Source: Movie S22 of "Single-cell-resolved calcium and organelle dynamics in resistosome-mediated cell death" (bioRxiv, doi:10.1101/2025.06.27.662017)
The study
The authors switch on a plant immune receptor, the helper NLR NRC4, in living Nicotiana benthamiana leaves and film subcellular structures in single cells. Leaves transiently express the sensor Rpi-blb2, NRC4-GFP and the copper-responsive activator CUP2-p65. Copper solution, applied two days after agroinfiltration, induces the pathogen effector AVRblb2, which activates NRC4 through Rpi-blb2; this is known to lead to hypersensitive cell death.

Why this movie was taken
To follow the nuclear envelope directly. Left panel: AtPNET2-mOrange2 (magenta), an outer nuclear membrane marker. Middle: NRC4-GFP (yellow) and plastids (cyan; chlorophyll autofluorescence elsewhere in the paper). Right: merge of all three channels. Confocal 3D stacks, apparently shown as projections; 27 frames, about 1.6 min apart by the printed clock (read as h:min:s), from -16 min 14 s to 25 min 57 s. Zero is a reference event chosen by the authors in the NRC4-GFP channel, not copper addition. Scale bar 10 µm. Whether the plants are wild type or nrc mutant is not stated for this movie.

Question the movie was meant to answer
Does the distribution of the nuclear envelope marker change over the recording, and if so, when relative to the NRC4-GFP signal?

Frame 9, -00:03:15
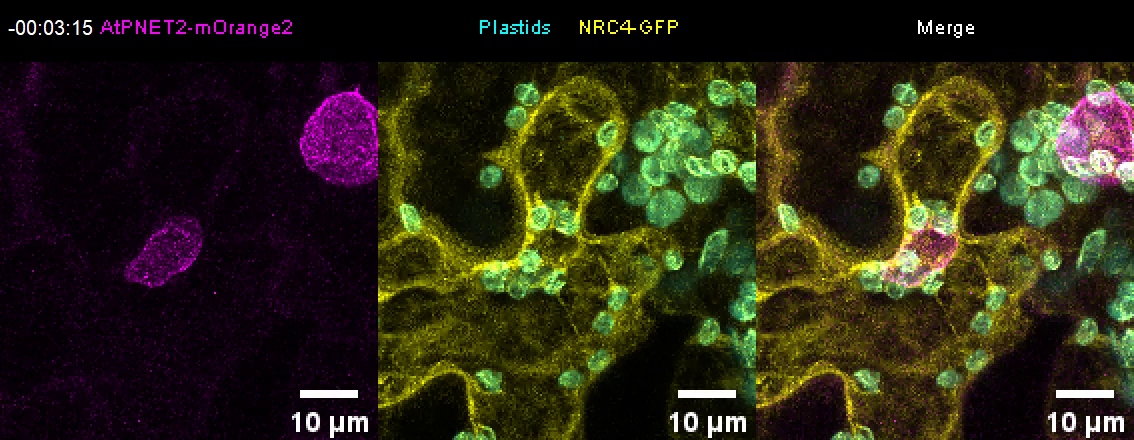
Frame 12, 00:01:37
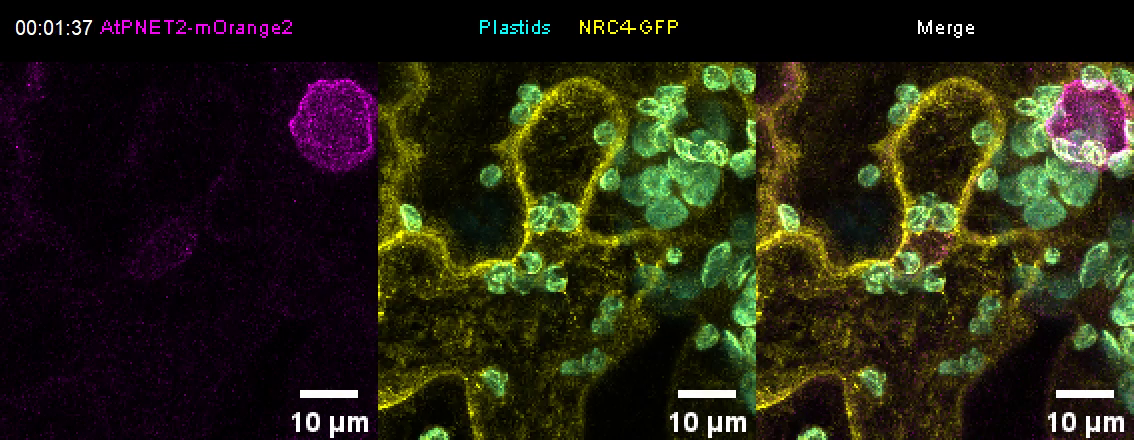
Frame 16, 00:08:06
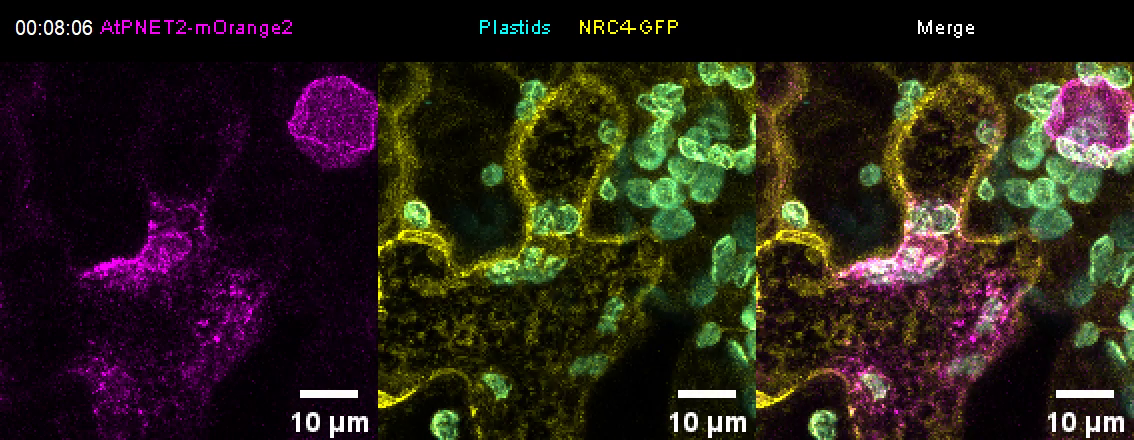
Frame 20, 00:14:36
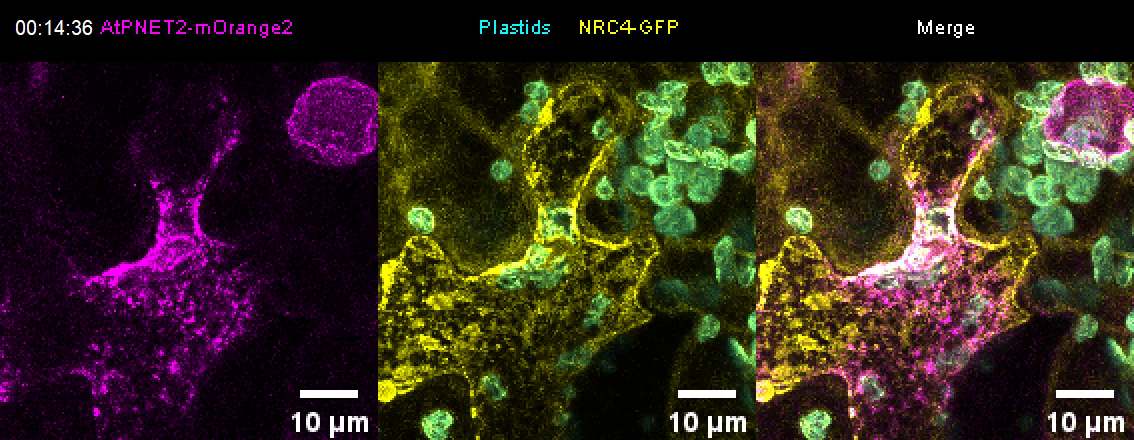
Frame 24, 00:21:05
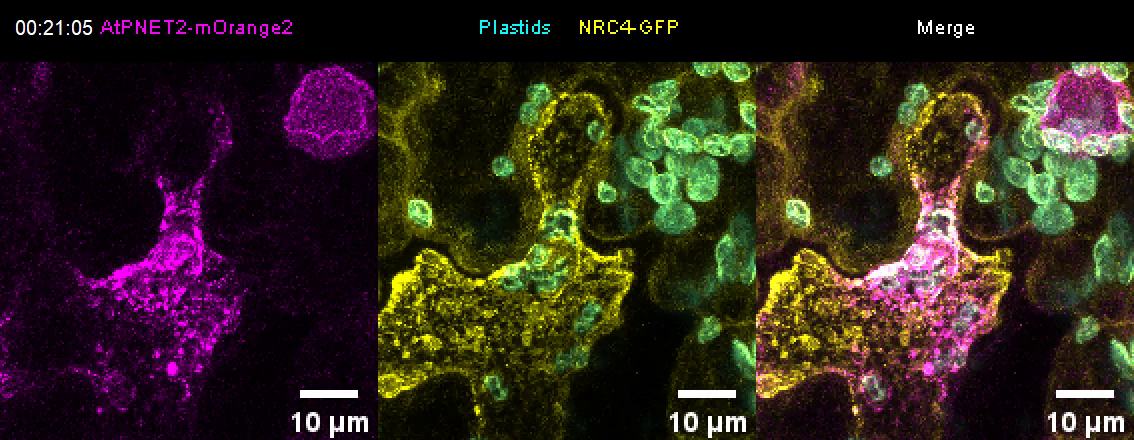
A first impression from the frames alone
PNET2-mOrange2 dims for about 5 min, then returns well above its starting level and outside the nucleus. Frames: nuclear PNET2 falls sharply between -01:38 and 00:00, stays faint to 03:14, rises at 04:52, and by 08:06-16:13 is several-fold brighter in total, in pockets, rims and specks. The nucleus of the neighbouring cell only dims slowly, so laser, focus or bleaching cannot explain a dip and rise limited to one cell. Established: mOrange2 is pH-sensitive, and the nuclear envelope is continuous with the ER. Inference: a transient acidification around the onset of NRC4 granularity (proton influx or vacuolar leak) could quench the marker. Later pH recovery, together with compaction of previously invisible ER marker, could unmask it. If so, the dip is a clock for a brief ionic or pH phase and not a measure of envelope loss. Autofluorescence of dying cytoplasm could supply part of the rise.

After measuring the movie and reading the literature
Nuclear envelope tag dims, then returns elsewhere brighter
In the one dying plant cell filmed this way, an orange tag on the nuclear envelope lost about 60% of its brightness in the frame when the immune receptor turned grainy, stayed faint for about 3-5 minutes, and then came back several times brighter, mostly outside the nucleus, for reasons not yet tested.

No test of cause could be run: there is no pH sensor, no pH-insensitive PNET2 and no second PNET2 cell. What follows is one cell, with partial comparisons.

A dying leaf cell carries PNET2-mOrange2 on its nuclear envelope, and a labelled neighbour nucleus lies in the same field. In the dying cell the nuclear signal falls by 60% in the frame when NRC4-GFP turns grainy, stays low for three frames, then climbs to more than twice its start. The neighbour loses about 15% in that frame. The nucleus keeps its outline and the plastids do not move. The observation is confirmed.

The lost signal does not appear elsewhere in the cell during the dip, and far more comes back: 463k before, 265k in the dip, 2.14 million at 16 min. These are projected display values and not protein amounts.

The drop, without the return, has a counterpart. In Movie S18 TPK1-mOrange2 on the tonoplast falls abruptly below its earlier range in 3 of 4 regions, two around time zero and one about 17 min later, while a stomatal cell is steady. The full dip and excess repeats in 0 of 5 other movies.

Acid quenching could explain the drop: mOrange2 is more pH-sensitive than EGFP, and the losses of 60% and about 30% in S22 and in one S18 region fit about pH 6.3 (inference, textbook pKa). Several measurements speak against it. In other S18 regions GFP falls less than predicted, and in two it recovers while orange does not. A pH-insensitive SOBIR1-mCherry dims around zero and partly returns, in an unstable plane. LifeAct-mOrange2 brightens in a nuclear region in that window. I put acid and dispersal level, at about 30% each.

The claim that the return is pH recovery fares worse. NRC4-GFP on the cell face stays flat to 10 min while PNET2 there rises almost sixfold. The rise is patchy and strongest on plastids and on the right. Gathering or unmasking of marker fits better, with possible inflow and some autofluorescence, although S11 cells do not glow late in the nominally same channel.

Fig. 7C shows the nearly empty panel at zero and the bright ones after, but the text says only that the marker diffuses after 4-5 min. The caution that remains: in this cell, loss of mOrange2 signal at time zero need not mean loss of the envelope. A pH-insensitive PNET2 fusion with a ratiometric pH sensor would decide it.

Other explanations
(a) Marker leaves the envelope and is diluted below detection (about 30% for the dip). For: the paper's own reading; ER fragments at zero; possible early glow at the lobe edge. Against: no gain in the cell at frames 11-12, although a projection could hide it; does not explain TPK1. (b) Focus or volume shift: about 15% for the dip; neighbour, plastids and outline argue against it. Inflow from outside the stack: about 20% for the rise. (c) Loss or cleavage of membrane-anchored fusions, whatever the fluorophore: about 15% for the dip; fits TPK1 and SOBIR1, not the return of PNET2. (d) Autofluorescence as main source of the rise: about 15%. For: the paper measures it in leaf discs (400/510 nm). Against: S11, nominally the same orange channel, has no bright late cytoplasm; laser power may differ. (e) pH recovery as main cause of the rise: about 10%. (f) Bleaching, laser change or splice: under 5%, the neighbour excludes it. Remainder: unknown.

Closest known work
Nearest: the source preprint 10.1101/2025.06.27.662017 (opened), same cell and same dispersal. Left as new: the fall at time zero that precedes the dispersal, the excess over baseline, and the smaller fall of GFP. PMC4474633 (opened, passages): mOrange2 listed as pH-sensitive (pKa>6), td-mOrange2 used to report vesicle pH, mCherry essentially insensitive; animal cells, no death. From search abstracts or openings only, not opened: PMC9796540 (pollen self-incompatibility lowers ATP and links to cytosolic pH and actin), PMC7570052 (anoxia acidifies wheat and rice cytosol), PMC10356608 (plant lamina disassembles in stress), PMC11467418 (an NLR that kills at the vacuole). Only five searches were made, so absence in print is weakly tested.

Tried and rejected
Bleaching, laser or global focus as sole cause (neighbour nucleus). Simple transfer of the nuclear pool to the cytoplasm (no matching gain at frames 11-12, 4-5-fold later excess; limited by projection). Bleed-through from NRC4-GFP (high-pass correlation about 0.30 at frames 14-16 with GFP flat). pH recovery as driver of the rise (GFP flat; TPK1 unrecovered). S23 as a repeat: orange falls 15.6 to 7 gradually and rises to 24 at 17-19 min, but GFP rises with it (12.4 to 23) as contents enter the plane. S14 nuclear mCherry-HDEL shows no dip (125 to 124 across zero), but it is lumenal and pH-insensitive, so it cannot test acid in the cytosol. The lowest S18 region was dropped as a repeat because its fall stays within its earlier range.

